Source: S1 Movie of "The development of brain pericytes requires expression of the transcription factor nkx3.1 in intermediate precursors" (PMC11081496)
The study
The authors ask where brain pericytes (cells that sit on the outer side of small blood vessels) come from, and what the transcription factor gene nkx3.1 does in their development. They use reporter lines, mutants, cell ablation and RNA sequencing in zebrafish embryos.

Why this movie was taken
It is part of the basic description of cells of the nkx3.1 lineage in the living brain. The embryo carries nkx3.1:Gal4 and UAS:NTR-mCherry; no mutation or drug treatment is mentioned. Red is mCherry, which persists after nkx3.1 mRNA is lost and so marks cells that have expressed the gene, not only those expressing it now. The authors call the filmed cells perivascular. Single panel, red channel only; vessels are not labelled in the frames. The matching figure stills are described as midbrain, dorsal view. The film covers 55 to 65 hours postfertilization in 30 frames; the frame interval is not stated, and no clock or scale bar is visible in the first and last frames.

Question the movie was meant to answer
How do the labelled perivascular cells behave over this period?

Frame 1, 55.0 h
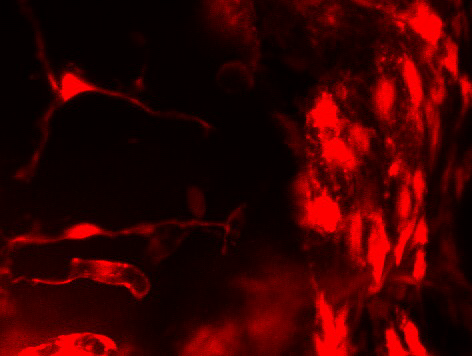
Brain pericytes sit on the outer wall of small vessels, sharing a basement membrane with the endothelium. In other work, endothelial Pdgfb acting on Pdgfrb is dispensable for their specification but needed for their migration and proliferation (PMC8537713). They help pattern and stabilise vessels, although zebrafish larvae lacking them still form a tight blood-brain barrier (PMC13225842). Around this age in zebrafish, mural cells are spreading onto the new brain vessels. Here Gal4 drives mCherry in cells that express, or once expressed, nkx3.1, so the stable protein reports history rather than current transcription. The film asks whether these cells migrate, extend processes, divide or stay put.

At 55 h several labelled cells already look like young pericytes. One has a compact, angular soma with three long, slender processes; another has a spindle-shaped soma strung along a thin strand that forks at its tip. Such shapes suit cells stretched along capillaries and reaching across branch points. A neighbour outlines a short, curved tube continuous with a fine process, perhaps a cell wrapping a vessel, although vessels are unlabelled. In the trunk, nkx3.1-lineage cells also form perivascular fibroblasts, which are globular with short processes (PMC7644104); the long processes here favour pericytes without proving it.

Beside this sparse group lies a crowded population of bright, blocky and elongated cells without resolvable long processes. They may be mesenchyme or other nkx3.1-lineage tissue; whether they supply perivascular cells cannot be judged from one frame.

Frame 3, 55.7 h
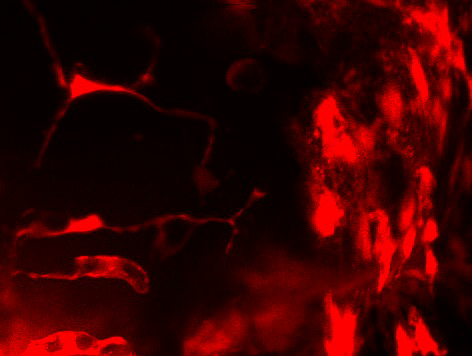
The young pericyte-like cells are remodelling their processes while their somata largely hold position. The angular cell's long process now turns sharply at its far end and runs down to a faintly labelled body. This link was only hinted at around 55.3 h. The faint body is not a fixed part of the cell: between 55.0 and 55.3 h it moved about one soma length from beside the spindle-shaped cell's strand to this tip, far more than the tissue shifted, and changed from oval to angular. It is probably a separate motile cell, perhaps a microglial precursor; in other work these colonise the tectum between 48 and 72 h (PMC8651297). Its weak label is unexplained, and focus could hide a second body.

The angular cell's soma has drawn out along this process, and a side branch now joins it, while an opposite process has lost its broad foot. In the spindle-shaped cell, one arm of the fork has become a longer, thinner strand with a flared tip, resembling an exploring end.

Actin-driven extension along vessel walls, probably guided by endothelial Pdgfb and matrix, could produce such changes within 40 minutes, though some strands may have come into focus. The tube-outlining cell keeps its form, as expected if it is anchored around a vessel. No division is visible, and no cell leaves the crowded population.

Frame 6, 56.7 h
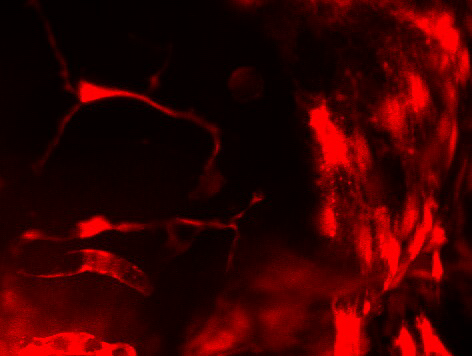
The angular cell is shifting its cytoplasm into one favoured process. Its soma loses a small knob and tapers, while the process becomes thicker and brighter as far as the bend. This goes steadily, step by step, and exceeds the slight tissue drift. Meanwhile the side branch fades and its link to the cell weakens, by retraction or by leaving focus. The process tip seems to run alongside the dim body beyond the bend, which keeps changing shape, so the two may be neighbours in contact rather than one continuous cell.

The spindle-shaped cell keeps its fork, but now the other arm lengthens while its soma rounds up. Neither cell travels far, so both probably redistribute actin and membrane along vessel paths. The tube-outlining cell straightens slightly, perhaps following its vessel.

In the crowded population, one blocky cell shrinks in view and an elongated cell stretches, then shortens. These cells are mobile or moving through focus, and none visibly joins the pericyte-like cells.

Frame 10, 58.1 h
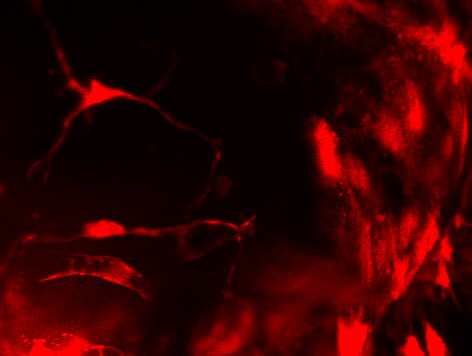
The angular cell reverses its bias toward one process, so the polarity I described at 56.7 h was temporary. Its soma regains a triangular shape, the favoured process thins, and the two opposite processes thicken at their bases, one ending in a small fork. Cytoplasm and actin are probably shared out again among competing branches while the cell stays anchored. The favoured process now runs past the dim body as a separate thin strand, supporting two neighbours rather than one cell. Its tip nears the spindle-shaped cell, but contact cannot be judged.

The spindle-shaped cell begins to shift its weight toward the fork. A bulge of cytoplasm moves out along the leading strand, clearest at 57.4–57.8 h, while the soma creeps the same way by about a quarter of its length and its rear foot stays put. One fork arm shortens, mostly in the last step, as the other lengthens. A faint loop beside the strand becomes clearer, perhaps membrane curving around a vessel. The tube-outlining cell develops dark gaps in its wall, suggesting thinner coverage or a shifted optical section.

In the crowded population, the lower end of one bright cell fades gradually, by retraction or focus loss. I see no division or departure.

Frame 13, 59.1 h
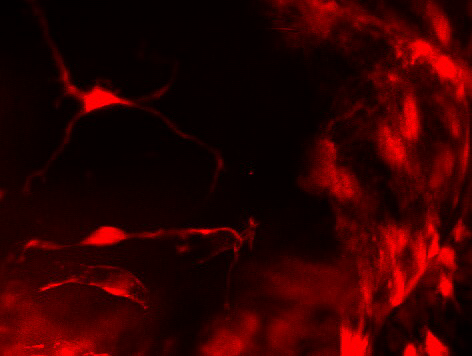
The angular cell is now putting material back into the side branch that faded around 56.7 h. That branch brightens step by step until it joins the base of the favoured process again, so its earlier loss was not permanent. Over the same hour the favoured process dims and its strand beyond the bend shortens, well short of the spindle-shaped cell. Retraction would fit competition between branches for actin and membrane. The dim body beside it also vanishes; it may have crawled away or left focus, so focus loss may also shorten the strand. The soma stays in place, as if the cell samples several vessel paths from a fixed base.

The spindle-shaped cell pauses, its soma holding its distance from the rear foot and keeping its long axis, while the far foot thickens and the fork tip spreads into short prongs, probably exploratory. Its side loop breaks into fragments. The tube-outlining cell keeps label mainly along one edge, so the optical section or its coverage has changed.

In the crowded population, a bright blocky cell blurs and dims, probably by leaving focus, while a thin strand becomes visible above it. No cell visibly divides or joins the pericyte-like group.

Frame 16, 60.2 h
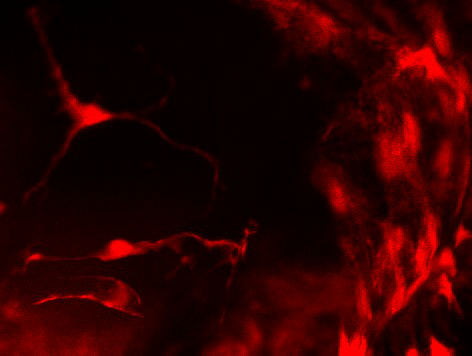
The spindle-shaped cell is now moving its soma along its own strand, toward the fork, faster than its earlier creep. The soma advances by just over a third of its length in an hour while the far foot keeps its position along that axis and the process between them thins, so tissue shift alone does not explain it. Probably the process lays an adhesive track along the vessel and actomyosin then moves the nucleus along it. On the leading side the strand becomes ruffled and arched, a small bright spot persists beneath it, and the fork's prongs gather into a small loop.

The angular cell's soma shifts the other way, mainly around 59.8 h, and merges with the thickened base of the opposite process. The favoured process survives, while the side branch dims again. My idea of a fixed base at 59.1 h was therefore too strong: the anchored processes seem to let the soma slide.

The tube-outlining cell shows both walls again, closed around one end, so its earlier one-sided label was probably a focal effect. I see no division, and no cell joins from the crowded population.

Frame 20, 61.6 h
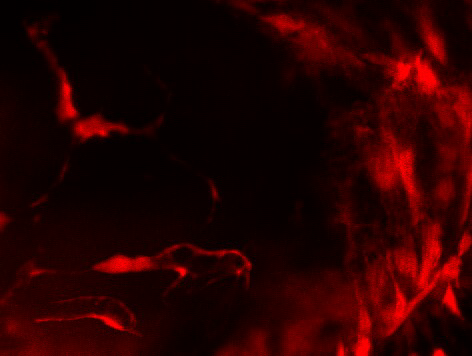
The angular cell now appears to divide, the first division I can support in this movie. Through 60.9 h its soma grows fuller, and by 61.2 h it is bright and rounded while its processes thin to broken strands. At 61.6 h two similarly bright bodies lie end to end with a narrow cleft between them, one along the opposite process and one toward the favoured process and side branch. This order fits mitotic rounding and then cytokinesis, though no nuclear marker confirms it. The thin processes persist, so the cell probably keeps its vessel contacts through mitosis, and each daughter may inherit some. Division in place would add mural cells without recruitment from elsewhere.

The spindle-shaped cell stops advancing and lengthens its soma. Its leading strand opens into loops around dark spaces, perhaps wrapping vessel segments, and a bright knot builds up beneath the first loop, ahead of the soma. Its fork prongs retract. In other work, zebrafish brain mural cells form scaffold-like nodes in their processes and later relocate their cell bodies to them (PMC8537713); this knot could be one. The tube-outlining cell holds its form.

In the crowded population, one bright mass splits into two patches, but overlap prevents calling it division.

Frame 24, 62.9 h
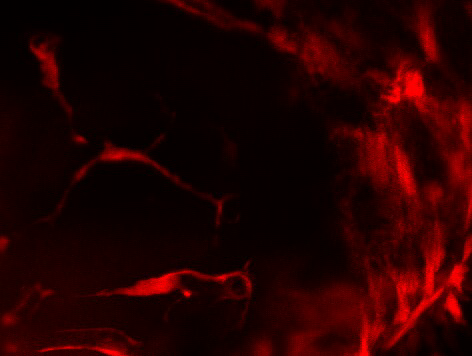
The two bodies now behave as separate cells, which strengthens the case for division at 61.6 h. One daughter's label moves outward along the opposite process, against the tissue drift, and gathers near its looped end, leaving a thinning tail with a small knot beside its sister. The gap widens clearly by 62.6 h; the knot may be retracting membrane or a remnant of the cytokinetic bridge.

The sister re-spreads quickly. By 61.9 h two long processes are continuous with it again, and its soma then flattens and slides toward the favoured process, whose tip forks by 62.9 h. Cytoplasm probably refills retained processes as the cell regains adhesion after mitosis, although refocusing could exaggerate this. Together the sisters cover diverging paths, probably along vessels.

The spindle-shaped cell's halt was only a pause. Its soma compacts without splitting, then advances by over half its length until its front nears the bright knot beneath the leading strand, while that knot and the fork end hardly move. This fits relocation of the body to a node made beforehand. The distal loop becomes a clear ring, perhaps around a vessel. A faint, shape-changing body crawls toward the favoured process and stops short of it, probably another motile cell of the microglial kind. No cell visibly arrives from the crowded population.

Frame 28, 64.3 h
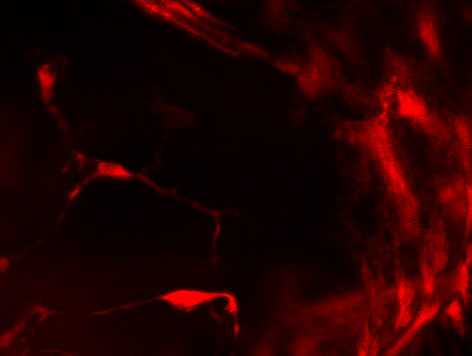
The spindle-shaped cell completes a body jump and then settles. By 63.6 h its soma has drawn in its rear, compacted into a bright, one-sided bulge and come to rest over the site of the former knot, as expected if a mural cell relocates its body to a prepared node. The rear process is left long and thin. Until 64.0 h the bulge barely advances; instead cytoplasm thickens the strand ahead, and by 64.3 h the soma has lengthened into it as far as the ring. The ring is itself drawn back toward the soma by about half a soma length, so the shrinking gap is only partly soma movement. The bulge resembles the "bump on a log" form known for pericytes. The ring persists to 64.0 h, then appears as an open hook, by remodelling or a shifted focal plane.

The sister nearer the fork shortens, mainly by drawing in the front of its soma, as its favoured process extends one tip branch toward the spindle-shaped cell without visible contact. Its remaining opposite process becomes continuous with another labelled cell at the edge of view by 64.3 h, though overlap cannot be excluded. The other daughter also compacts. Its knot sprouts prongs and meets the sister by a thin thread from 63.6 h, so it now looks less like retracting debris than a live contact or persistent bridge.

No cell visibly joins from the crowded population.

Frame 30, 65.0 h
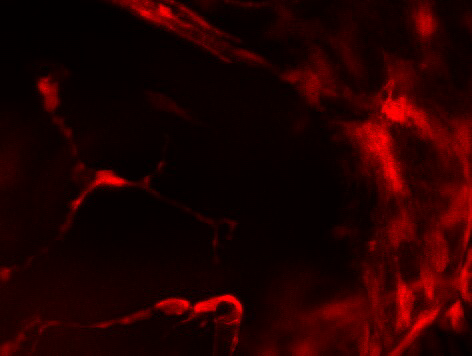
The spindle-shaped cell now divides, the second division this movie supports. Its single soma at 64.3 h becomes two similarly bright bodies joined at a pinched waist by 64.7 h, and a narrow gap separates them by 65.0 h, as expected for cytokinesis across the cell's long axis. The compaction at 63.6 h may therefore have been partly mitotic rounding, and the lengthening at 64.3 h an early stage of division. One daughter stays where the soma had settled and inherits the rear process, which thickens as cytoplasm probably flows back into it. The other lies further forward and arches around a round dark space, with two parallel strands beyond it, probably wrapping a vessel seen end-on or at a bend. In other zebrafish work, division during migration likewise leaves one mural cell in place and supplies another to uncovered vessel (PMC8537713). Abscission cannot be judged.

The earlier sisters stay in place. The thread between them becomes beaded but persists, and the favoured process thins while its tip branch bends into a hook.

Over ten hours, these perivascular cells remodel processes, slide along apparent vessel paths and divide locally while keeping their processes. I saw no recruitment from the crowded population.

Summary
Pericytes enclose small vessels; in other work Pdgfb–Pdgfrb signalling drives their migration and proliferation (PMC8537713). Here cells with nkx3.1 history show young-pericyte behaviour: long processes hold apparent vessel paths while cell bodies shift, slide and divide. From 55 to 59 h the angular cell lengthened, thinned and refilled competing branches with its soma in place, while the spindle-shaped cell remodelled its fork and its soma only crept forward. After 59 h the spindle-shaped soma advanced in bouts along its own strand, probably by actomyosin pulling on adhesions, and by 63.6 h it had settled at a bright knot formed there earlier. The angular cell rounded around 61.2 h and apparently divided by 61.6 h; its daughters then spread along diverging paths, linked by a thin thread from 63.6 h. The spindle-shaped cell apparently divided at 64.7–65.0 h. The tube-outlining cell kept its form until tissue drift carried it out of view. Faint, shape-changing bodies moved independently past these cells and were probably microglial precursors, which colonise the tectum at this age (PMC8651297). The crowded population dimmed and changed shape, but focus changes prevent firm conclusions about it.

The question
The labelled perivascular cells remodel processes, translocate along existing strands and proliferate locally. The movie answers the question partly. Process remodelling is clear between 55.0, 56.7 and 60.2 h. Soma translocation is clear when the spindle-shaped cell is compared with its rear foot and fork at 59.1, 60.2 and 62.9 h. Division is well supported: one angular cell at 60.2 h is two bodies at 62.9 h, and the spindle-shaped cell is two at 65.0 h. However, there is no nuclear marker, vessels are unlabelled, and only a few cells in one embryo are followed. Contact with vessels, pericyte rather than fibroblast identity, lineage source and typical rates therefore remain open. No recruitment was seen.

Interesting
1. Dividing cells keep their processes. Thin strands persisted through rounding at 61.2–61.6 h and soon refilled, so vessel coverage may survive mitosis and guide daughters. Confidence is moderate to high for persistence, low for function. Test with membrane and histone reporters plus a vessel marker, and track whether daughters reuse inherited strands.

2. The spindle-shaped cell moves its body to a knot formed beforehand, then divides there. One daughter stays at the knot site and the other covers the ring, which may enclose a vessel at a branch or bend. Zebrafish brain mural cells are known to jump to scaffold-like nodes and to divide as they do so, leaving one cell behind (PMC8537713). The sequence is seen in one cell, so the match is suggestive; whether the knot is an adhesive node is a guess. Test by volumetric imaging with labelled endothelium and junctions, mapping knots, jumps and divisions.

3. A thread links the first sisters from 63.6 h to the end. It could be a lasting cytokinetic bridge, or renewed contact that helps sisters space themselves; the knot at its end stood apart from the sister at 62.6–63.3 h, which favours renewed contact. Confidence is low, because overlap would look similar. Test with a midbody marker, photoconversion of one sister to detect cytoplasmic exchange, and laser cutting of the thread.

